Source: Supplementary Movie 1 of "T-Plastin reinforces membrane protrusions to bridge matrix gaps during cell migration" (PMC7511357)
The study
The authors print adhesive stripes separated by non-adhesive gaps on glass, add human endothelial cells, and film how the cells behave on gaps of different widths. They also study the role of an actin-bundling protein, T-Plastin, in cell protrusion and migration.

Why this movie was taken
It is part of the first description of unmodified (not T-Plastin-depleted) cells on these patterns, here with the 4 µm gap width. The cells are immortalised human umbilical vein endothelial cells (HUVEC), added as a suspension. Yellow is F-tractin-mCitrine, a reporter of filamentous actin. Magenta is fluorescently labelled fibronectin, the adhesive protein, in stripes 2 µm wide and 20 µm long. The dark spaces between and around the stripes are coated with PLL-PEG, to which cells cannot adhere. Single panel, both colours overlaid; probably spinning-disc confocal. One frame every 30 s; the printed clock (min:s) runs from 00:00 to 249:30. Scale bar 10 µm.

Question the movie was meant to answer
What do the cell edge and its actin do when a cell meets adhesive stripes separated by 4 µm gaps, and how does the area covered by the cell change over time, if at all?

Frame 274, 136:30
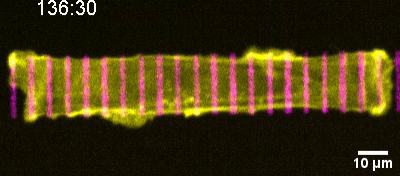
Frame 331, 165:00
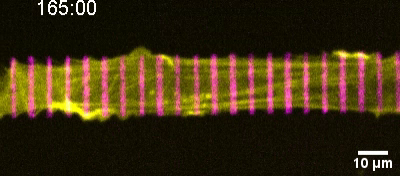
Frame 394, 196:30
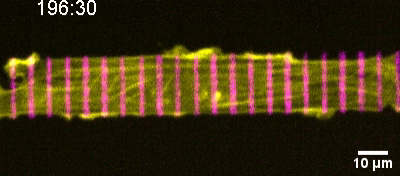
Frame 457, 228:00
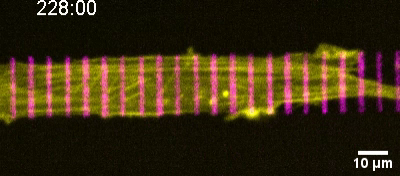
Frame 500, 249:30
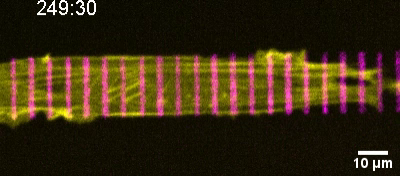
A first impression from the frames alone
Travelling F-tractin ridges behave like edge repair: they reach failed corners before fibronectin is re-covered. Seen: F-tractin-rich ridges with small aprons move along the long sides without interruption. One on one side has its leading end over successive stripes at 196:30, 199:30 and 206:30, about 2.2 µm/min. Lost corners are re-covered as a ridge arrives (146:00-160:00, 228:00-246:00), whereas one that fades by 215:30 short of the corner leaves it open. Established: lateral waves of actin assembly occur in other spreading cells, and ventral actin waves can precede integrin engagement. Inference: here a wave running along an edge with interrupted ligand re-establishes adhesion on stripes lost to retraction, which would make it a maintenance mechanism distinct from the tongues that first cross the gaps. This is one cell with few repair events and no marker for Arp2/3 or integrin.

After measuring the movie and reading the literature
Travelling edge waves re-cover lost adhesive stripes
In one endothelial cell, actin-rich bulges travel along the long sides and the sagging edge is restored as they pass, but they also run over edge that was never lost and do not arrive before the membrane, so this looks like ordinary travelling protrusion and retraction rather than a dedicated repair response.

The tests that a repair mechanism needs came out against it or could not be run. Ridges do not precede the membrane: edge velocity leads F-tractin by about two minutes, and the first ridge signal falls with or after recovery in 60% of columns. Ridges are not reserved for lost edge: 68% and 58% of protrusion onsets on the two sides began over edge with no prior deficit. Whether a ridge nearer mid-cell predicts recovery further out was mostly non-significant. Adhesion, Rac and Arp2/3 were not imaged or perturbed.

What is seen, in one cell, is still clear. After spreading, its long sides span 4 µm gaps between stripe ends. Kymographs corrected for stage jitter show repeated oblique bands on both sides. Between them the edge slips inward, then returns. Of 19 recovery fronts, 13 were coherent and all 13 ran outward at 1.9-5.3 µm/min; five of the rest had no reliable direction. Losses sit mainly at the ends, which favours outward recovery. The ridge timed by the first reader moves at 2.17 µm/min. Both named corner recoveries and the one named failure are present. High F-tractin accompanied 72% and 74% of column recoveries, against means of 43% and 35% after time shifting, though on the top side the best shift reached 69%. An advancing edge is actin-rich anyway, so this is association. Three of four flank quadrants show an outward lag; one does not, and one ridge runs inward.

The best account is a travelling protrusion-retraction cycle whose protruding phase also restores the edge. Re-adhesion is inferred.

It repeats in none of five other movies opened, but only two were measured. The knockout cell on 4 µm gaps has a much quieter edge, yet weak travelling correlations remain, so it is not a clean absence. The wild-type cell on 8 µm gaps makes bumps pinned at stripe ends. Each is one cell; nothing follows about T-Plastin or gap width.

In the text passages, Fig. 1, Fig. S1 and Fig. S4 the paper does not report this; Fig. 5 was not opened. Fig. S1b, on solid stripes, shows shifting flank patches, hinting that gaps are not required. Nearest opened work describes ventral actin waves that precede integrin at similar speed, away from the cell edge, and Rho-GTPase waves behind protrusion-retraction. What is left as new is the setting. Imaging paxillin while blocking Rac ahead of one ridge would decide.

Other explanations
1. Repair response, where loss recruits or guides a wave and the wave restores adhesion. For: recoveries coincide with ridges above shifted controls (72%/74%); 1 failed ridge left its corner open. Against: most onsets lie on intact edge (68%/58%), F-tractin does not lead, and recoveries without ridge signal occur. Untested: perturbation ahead of a ridge, adhesion marker. About 0.10.
2. Plain coupling: any advancing edge is actin-rich, so the association carries no information on cause. It limits the claim, but does not by itself give an ordered sequence of recoveries. About 0.10 as the whole story.
3. Tension cycles: contraction sags the flank, relaxation lets it return. For: stress fibres become visible as sagging appears. Against: bright overshoot beyond stripe ends moving steadily. No tension measure. About 0.04.
4. Jitter, focus or threshold artefact: jitter is sub-pixel and the bands are plain in raw frames. About 0.01.

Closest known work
Nearest opened: PMC3206032 (passages): F-tractin-marked ventral actin waves at 1.61±1.06 µm/min precede integrin waves. Same: reporter, similar speed. Differs: defined as independent of the cell edge, uniform fibronectin, integrin imaged; here waves are at the edge and F-tractin does not lead it.
PMC7380942 (passages): Rac/Rho oscillations drive protrusion-retraction, with waves from front to rear. Same: periodic travelling protrusive activity. Differs: no flank waves on gapped ligand.
Not opened, abstracts only: PMC3305346 (shape waves along the sides of Dictyostelium), PMC6705860 (actin waves in microglia). From a citation in a check, not found: Barnhart 2017, adhesion-dependent wave generation in crawling cells. From memory, not opened: Döbereiner 2006 lateral membrane waves; endothelial ventral lamellipodia closing micro-wounds (not found).
Left as new: only the setting, one cell whose flank waves cross 4 µm gaps and re-cover stripe ends in sequence. Ten searches do not exclude earlier reports.

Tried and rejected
First flank kymograph used stripe ends mis-fitted by text outliers and gave false chevrons; redone. Registration failed, rerun; in the 8 µm movie it reached its ±4 px limit, so those numbers are rough. Lead-time test: no lead. Upstream prediction: 2 of 8 conditions significant, one of them an outward control. KO as 'absence' control rejected as clean: edge motion is smaller (1-3% of points >1 µm beyond its median against 12-24%), but weak 12 µm correlations remain (0.33 or 0.35 in the outward sense or at zero lag, up to 0.38 at an inward lag), so travelling motion is not excluded. Wild-type 8 µm: 10 µm correlations 0.17 or less, not the same spacing. T-Plastin-mRuby3 movie too coarse. A bump near x=315-325 px on the bottom flank, about 218-226 min, is a recovery attempt ahead of any ridge that was lost again.

